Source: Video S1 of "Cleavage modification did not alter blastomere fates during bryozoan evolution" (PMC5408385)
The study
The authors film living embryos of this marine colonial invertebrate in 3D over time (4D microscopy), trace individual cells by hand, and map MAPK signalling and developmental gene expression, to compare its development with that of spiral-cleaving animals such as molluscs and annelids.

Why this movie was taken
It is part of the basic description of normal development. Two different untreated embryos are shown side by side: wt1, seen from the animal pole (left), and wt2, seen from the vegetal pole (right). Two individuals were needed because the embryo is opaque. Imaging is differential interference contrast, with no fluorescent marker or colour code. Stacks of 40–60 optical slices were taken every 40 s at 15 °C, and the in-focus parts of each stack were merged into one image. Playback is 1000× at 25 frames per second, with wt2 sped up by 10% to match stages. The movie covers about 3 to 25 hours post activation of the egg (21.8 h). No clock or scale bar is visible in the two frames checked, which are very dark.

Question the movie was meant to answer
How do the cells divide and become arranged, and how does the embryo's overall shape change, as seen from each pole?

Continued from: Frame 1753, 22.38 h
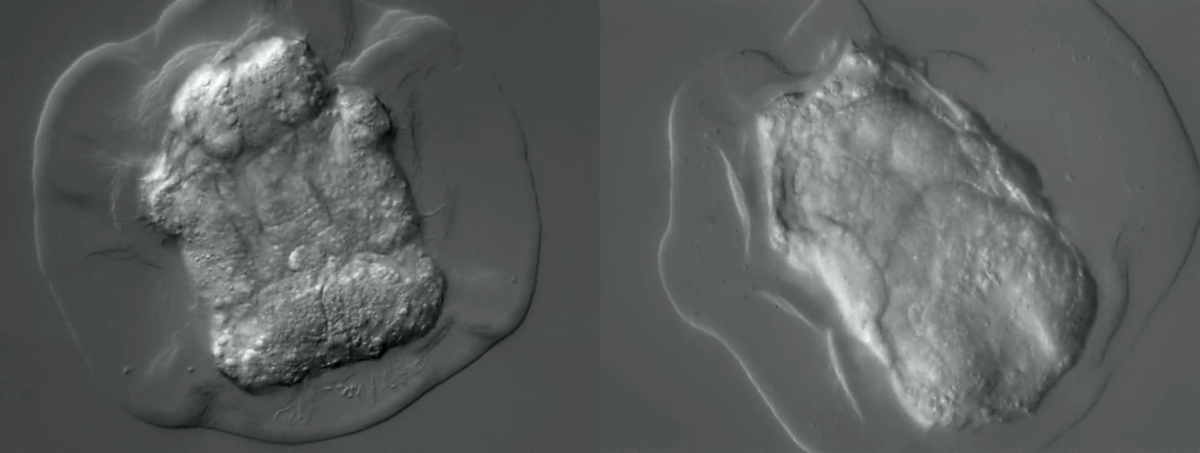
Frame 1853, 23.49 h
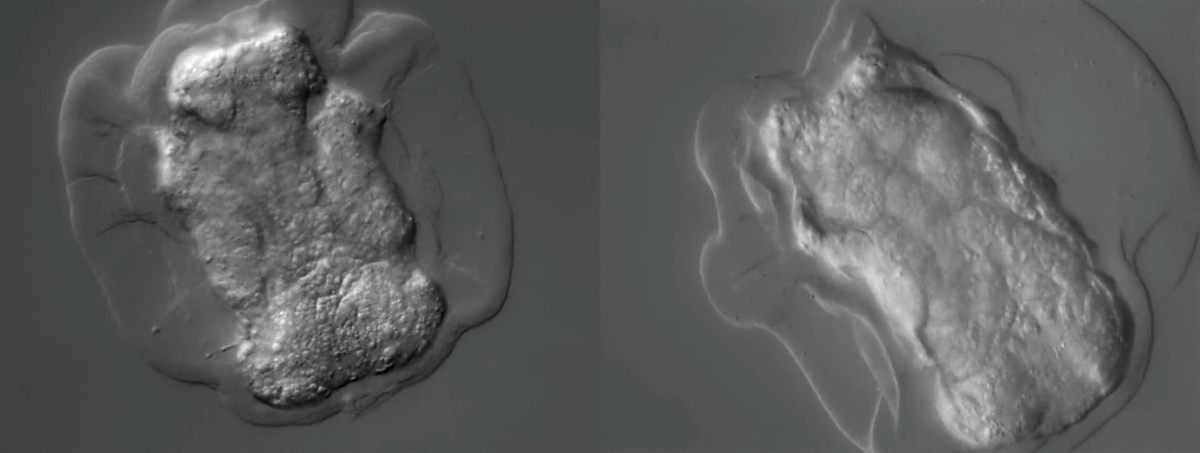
The embryos keep lengthening, and wt1's territories change from raised blocks into a more continuous elongated body. wt1's granular band broadens into a rounded lobe and loses its cleft, so that cleft was transient. Small angular cells become distinct where the band meets the smooth sheet by 22.94–23.30 h, perhaps as folded epithelium unrolls or as cells change shape; no division is resolved. The lobe beside the dome stretches into a ridge along the flank, then its inner groove softens by 23.49 h.

wt2 extends mainly away from its pointed tip. Its main groove persists, while rounded swellings show in the vegetal field and coarse granules shift between them. Internal tissues probably press against or move beneath the epithelium, but this surface view cannot identify organs.

Both envelopes draw closer in places, most clearly around wt1, supporting softening or fluid loss. Ciliary pulling remains possible, though wt1's hairs are less evident. Neither embryo has hatched.

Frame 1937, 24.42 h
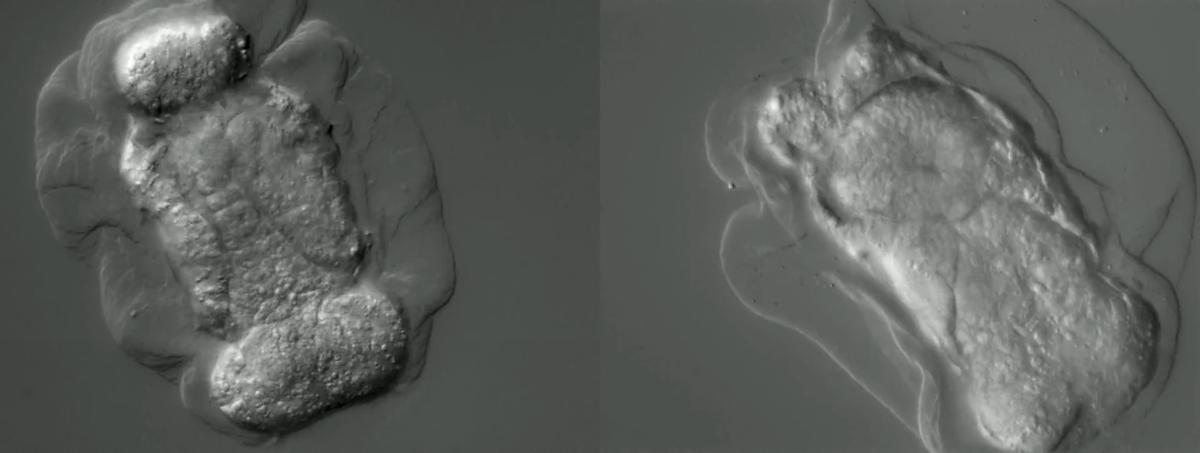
The embryos now divide their elongated bodies more strongly into lobes, so wt1's turn toward a continuous body at 23.49 h was temporary. wt1's dome draws in its two inward-facing bulges, then pulls away quickly between 24.11 and 24.42 h, leaving a narrow waist. The opposite granular band rounds into a smooth oval, and its angular cell pattern fades. Contraction around the waists could pinch out both ends, with or without early muscle; changing tilt may exaggerate the gap.

Between these ends, a long groove sharpens from 23.80 h beside one flank, while the other flank broadens into an oval panel by 24.42 h. Small bulges between them suggest cells folding or being displaced; no division is clear.

In wt2, an arched border sharpens by 23.80 h around a vegetal swelling and persists, as a granular lobe separates beside the tip. The swelling is probably an internal tissue or cavity pressing outward, but its identity is unknown. wt1's envelope crumples further, yet neither embryo has hatched.

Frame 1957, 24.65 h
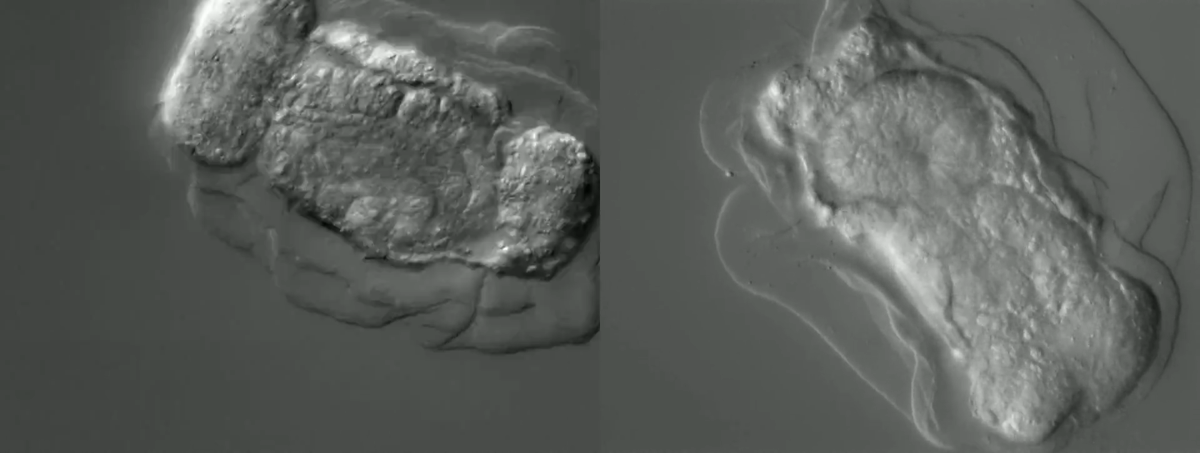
Wt1 begins to move as a whole, most likely because its cilia now beat strongly enough to turn it. It drifts and rolls slowly until 24.61 h, then swings round by probably more than a right angle in under three minutes, with the crumpled envelope still around it. Cells cannot rearrange into a new long axis that fast, so this is bodily movement. Early muscle or a disturbance in the dish could also contribute. Individual cilia are not resolved, and a rod beside one flank at 24.57–24.61 h could be a ciliary tuft, an envelope fold or debris.

Both end lobes and the waists survive the turn, so they are real body regions. The oval panel and long groove I described at 24.42 h blur as the body rolls, so they were probably partly a matter of viewing angle.

wt2 does not turn. It shifts sideways once between 24.60 and 24.65 h, by about 4% of its body length, but body and envelope move together, so this is probably a shift of the field rather than swimming. Its vegetal swelling rounds slightly around a shallow central dimple, consistent with an internal tissue or cavity, but no opening is proven. Neither embryo has visibly hatched.

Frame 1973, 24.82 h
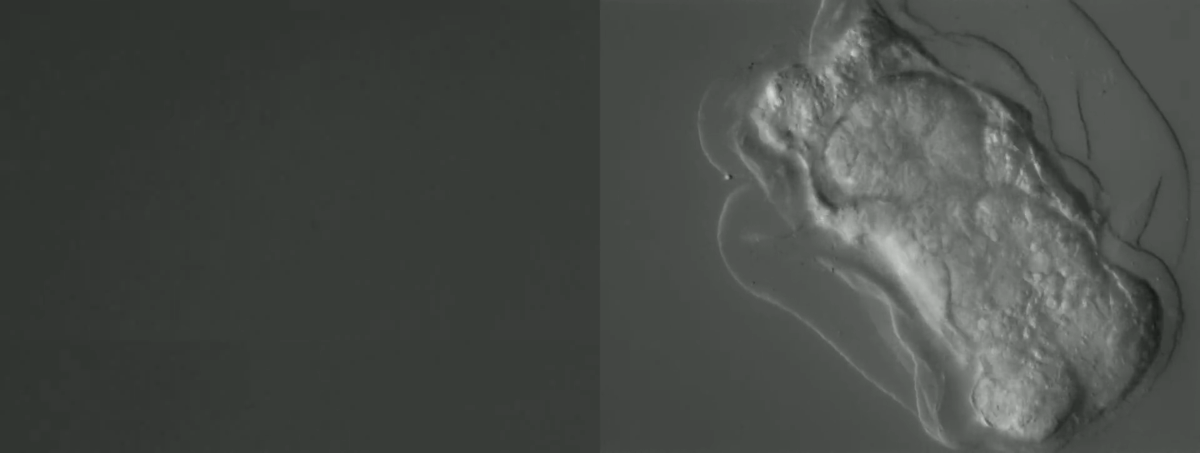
Wt1 has most likely left the field by its own ciliary swimming. It is present at 24.65 h and gone by 24.69 h, together with its crumpled envelope, and it does not return. This follows directly on its roll and swing, so it strengthens the case for beating cilia strong enough to move the whole embryo. It was probably still enclosed when it left, as no empty envelope remains behind. The empty field keeps its earlier background brightness for about five minutes before the final fade begins, so the fade did not hide the embryo. A current or knock in the dish cannot be excluded, because the two embryos were probably filmed separately and wt2's stillness now says little about wt1.

wt2 stays in place and keeps its body plan. Fine creases radiate from the dimple in its vegetal swelling, which suggests wedge-shaped cells converging on a centre, as in an epithelium constricting at its apices or surrounding a cavity. It could be a larval organ such as the gut or internal sac, but this is a guess. The lobe at the end opposite its tip rounds up with a sharper border, probably through local contraction or slight rolling. wt2 has not hatched.

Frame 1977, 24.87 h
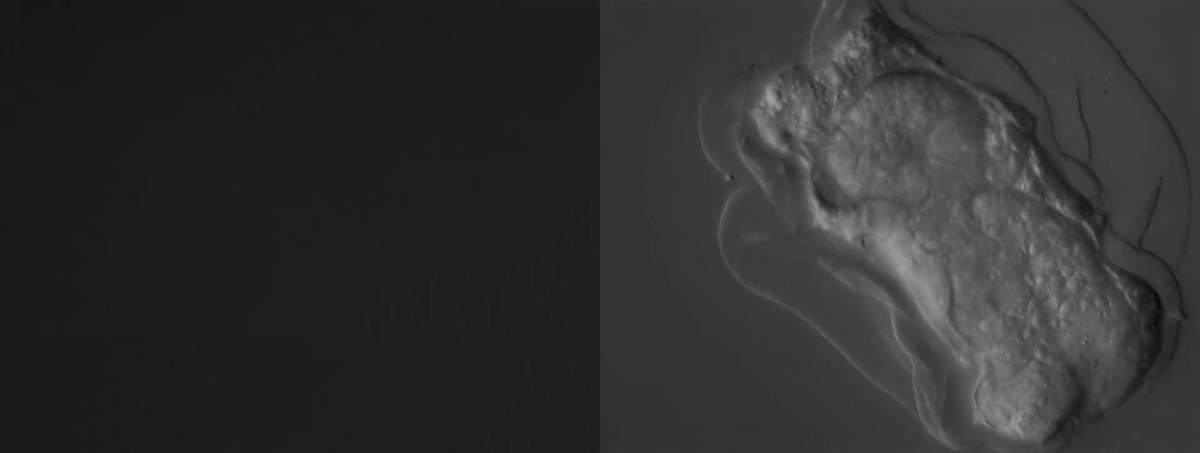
Wt2 holds its elongated, lobed body inside the envelope for these last three minutes. The darkening is a fade-out, not a change in the tissue. The tip, the granular lobe beside it, the main groove and the rounded lobe at the opposite end all stay put. The envelope keeps the same folds, so there is no sign of hatching or of the whole-body turning that wt1 showed.

The vegetal swelling alters slightly: its radiating creases are less distinct, and a smoother, rounded area shows on one side of the dimple. The internal tissue may be shifting under a thin epithelium, but fading contrast could account for much of this. The convergence of wedge-shaped cells that I proposed therefore remains unconfirmed.

wt1 does not reappear. Its field was already empty and evenly lit before both panels began to fade, so the fade does not explain its absence. Swimming away remains the likeliest reading, though the exit itself fell between successive views.

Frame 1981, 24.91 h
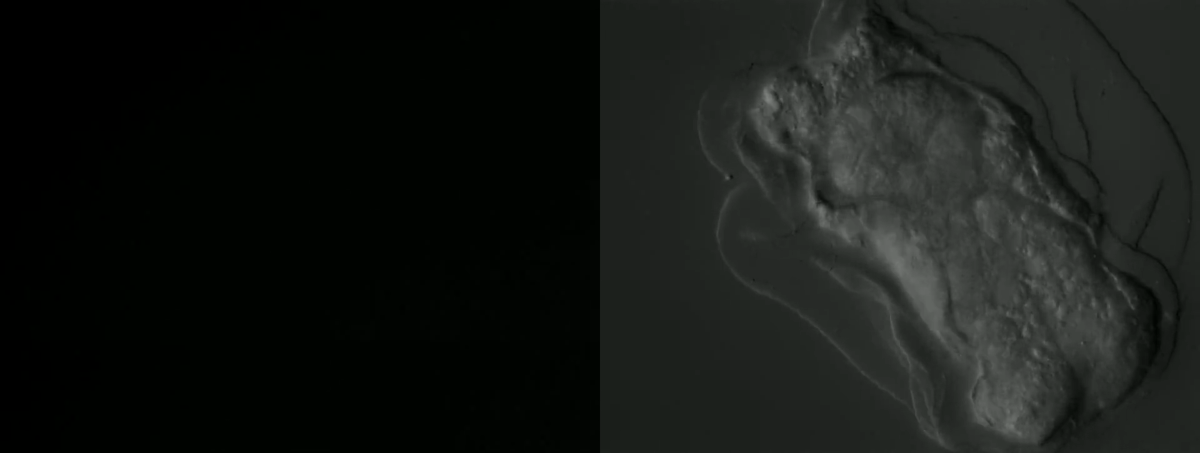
Wt2 keeps its overall body shape while its softer parts still shift from minute to minute, in an embryo that otherwise stays put as the picture fades out. The rounded end lobe loses the sharp inner border it had at 24.87 h and spreads toward the main body, with the coarse granules at its base displaced. The outer flank and the envelope's folds hardly move, so local contraction or relaxation, perhaps by early muscle, is likelier than whole-body rolling, though slight tilt could contribute.

In the vegetal swelling, the smooth rounded area from 24.87 h does not persist and faint creases converge on its centre again. That makes the lost creases a passing change, and a radially organised internal tissue or cavity somewhat more plausible, but its identity is still unknown. No opening, cilia or hatching is visible. wt1's panel is black, so its disappearance remains unexplained beyond the earlier swimming hypothesis.

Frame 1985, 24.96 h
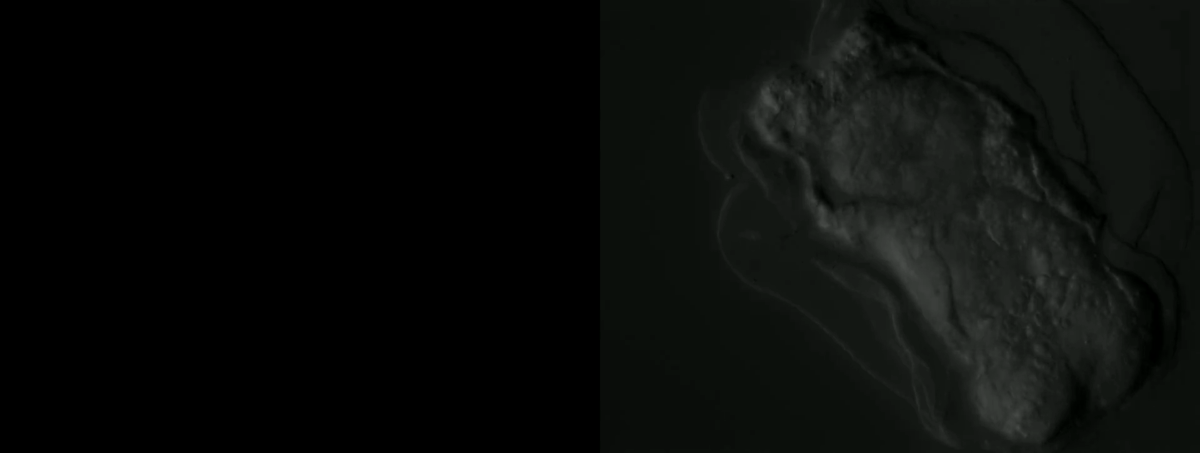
Wt2 does not visibly change its body plan in these last three minutes, and the dimming is still the fade-out. The pointed tip, the granular lobe beside it, the main groove and the broad vegetal swelling all stay in place, as do the envelope's folds. The embryo is therefore neither hatching nor turning as a whole.

The rounded end lobe remains broadly joined to the body, so its loosening at 24.91 h has not reversed. Coarse granules near its base look slightly rearranged, and the inner groove along the flank can be followed a little farther. Small movements of the epithelium or the tissue beneath could explain both, but the fading contrast makes them too weak to count as events.

The radiating creases in the vegetal swelling are now too faint to test, so its identity as an internal organ or cavity stays open. No opening or beating cilia can be seen, and wt1's disappearance remains unexplained.

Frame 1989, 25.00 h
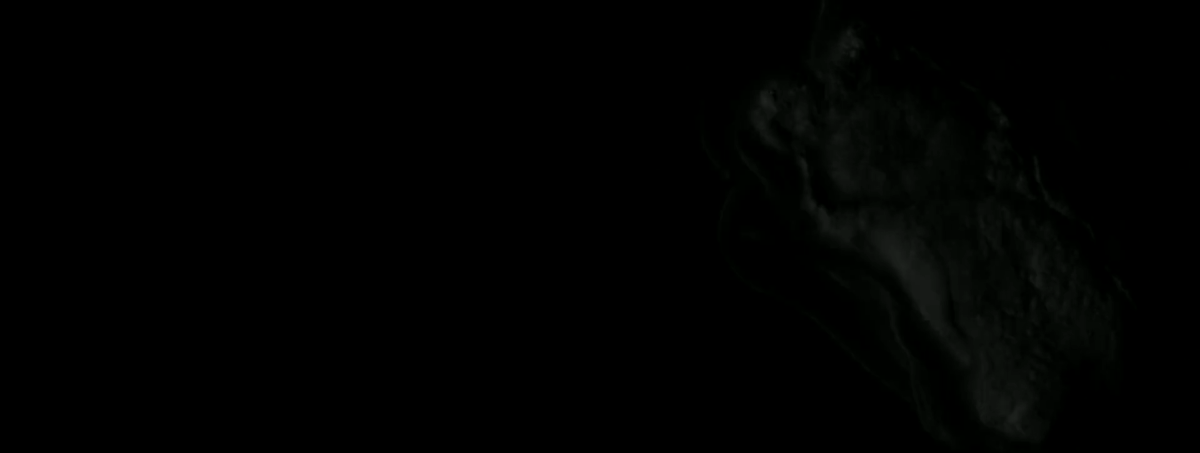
Wt2 ends the movie with its body plan unchanged, an elongated, lobed embryo still inside its envelope. The final darkening is the fade-out, not a change in the tissue. The pointed tip, the granular lobe beside it, the main groove and the vegetal swelling all keep their places, as does the smooth flank. The inner groove along that flank persists with only a slight change in its curve. Granules on the other side of it look a little rearranged, which could be small movements of the epithelium or of tissue beneath, but the contrast is too weak to call this an event.

The embryo therefore shows no hatching, whole-body turning or new folding at the close. From the vegetal side, its early two-fold symmetric shape has given way to a lobed, asymmetric one. The closure of cells over the vegetal centre was seen at about 12–13 h, but the path of the internalised cells beneath the surface was not. The identity of the vegetal swelling remains unresolved, and wt1's departure by swimming is likely but not proven.

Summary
The embryo partitions a fixed store of yolky cytoplasm through oriented divisions, and cells round up to divide, then flatten against their neighbours. Two similar blastomeres (3.00 h) cleave at right angles from 3.09 h, and the four cells compact by 3.58 h as coarse granules clear from the central surface. Third cleavage stacks an animal tier over a vegetal one (about 4.12 h). The next round gives a two-fold symmetric rectangle, animal cells first (by 5.22 h) and vegetal cells by 5.31 h. Marginal divisions widen it into a lobed disc (7.97 h), which becomes nearly round (10.72 h). Division timing first separates one quadrant: the D-quadrant animal cell divides at about 11.8 h, nearly two hours after its counterparts. Vegetal cells close over the centre of their pole at about 12–13 h, as the large central cells very probably internalise. Smooth polar fields separate from a granular rim (13.47 h). From about 16.7 h the D sector reorganises and folds, probably by local contraction or bending. The body becomes angular (20.17 h), then elongates (from 22.4 h). wt1 swings round by 24.65 h, probably by ciliary beating, and is gone by 24.69 h. wt2 shows no hatching.

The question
The movie answers most of this. It is clearest for early cleavage: equal perpendicular divisions (3.00–3.58 h), stacked tiers without an evident spiral offset (4.12 h) and paired rows in a rectangle (5.22–5.31 h) support a biradial pattern, as other work on this species describes [PMC5104510]. Overall shape change is also clear, from lobed disc (7.97 h) to asymmetric, angular embryo (20.17 h) and long, lobed body (24.65 h), and two further untreated embryos in the study pass through the same forms. Later cell arrangement is only partly answered, because merged focus and opacity hide borders and prevent reliable counts after about sixteen cells; the authors' tracking of wt1 and wt2 supplies the quadrants. Gastrulation shows at the surface as vegetal closure, but the paths of internal cells, including a mesodermal cell the authors tracked in wt1 during elongation, cannot be followed here. Cells cannot be matched between the two embryos' poles.

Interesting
1. Coarse granules leave the central surface at the four-cell stage (3.58 h), and the margin stays granule-rich (7.97 h). Early cytoplasmic sorting may bias cell composition or fate. I am fairly sure of the pattern but unsure of its role or whether granules sink or move outward. Yolk dyes, optical sections and brief cytoskeletal inhibition could test this.

2. Corresponding animal cells divide at 10.0–10.2 h in three quadrants but only at about 11.7–11.9 h in D, the sector that later folds into lobes. The delay may mark an early difference in fate or signalling. I am fairly sure of the timing, which the authors' tracking shows in wt1 and reports in another embryo, but unsure of its cause. Blocking candidate signals, or culturing separated quadrants, would test whether it is intrinsic. The vegetal tier's lag at the sixteen-cell division is much shorter, about five minutes.

3. The envelopes indent and crumple (22.38–24.65 h) as the body lengthens, before any visible hatching, and those of two further untreated embryos do so too. The embryo may soften them enzymatically, lose fluid or pull on them with cilia. The shape change is clear, but its cause is a guess. Ciliary inhibitors, protease inhibitors and measurements of envelope volume could separate these.

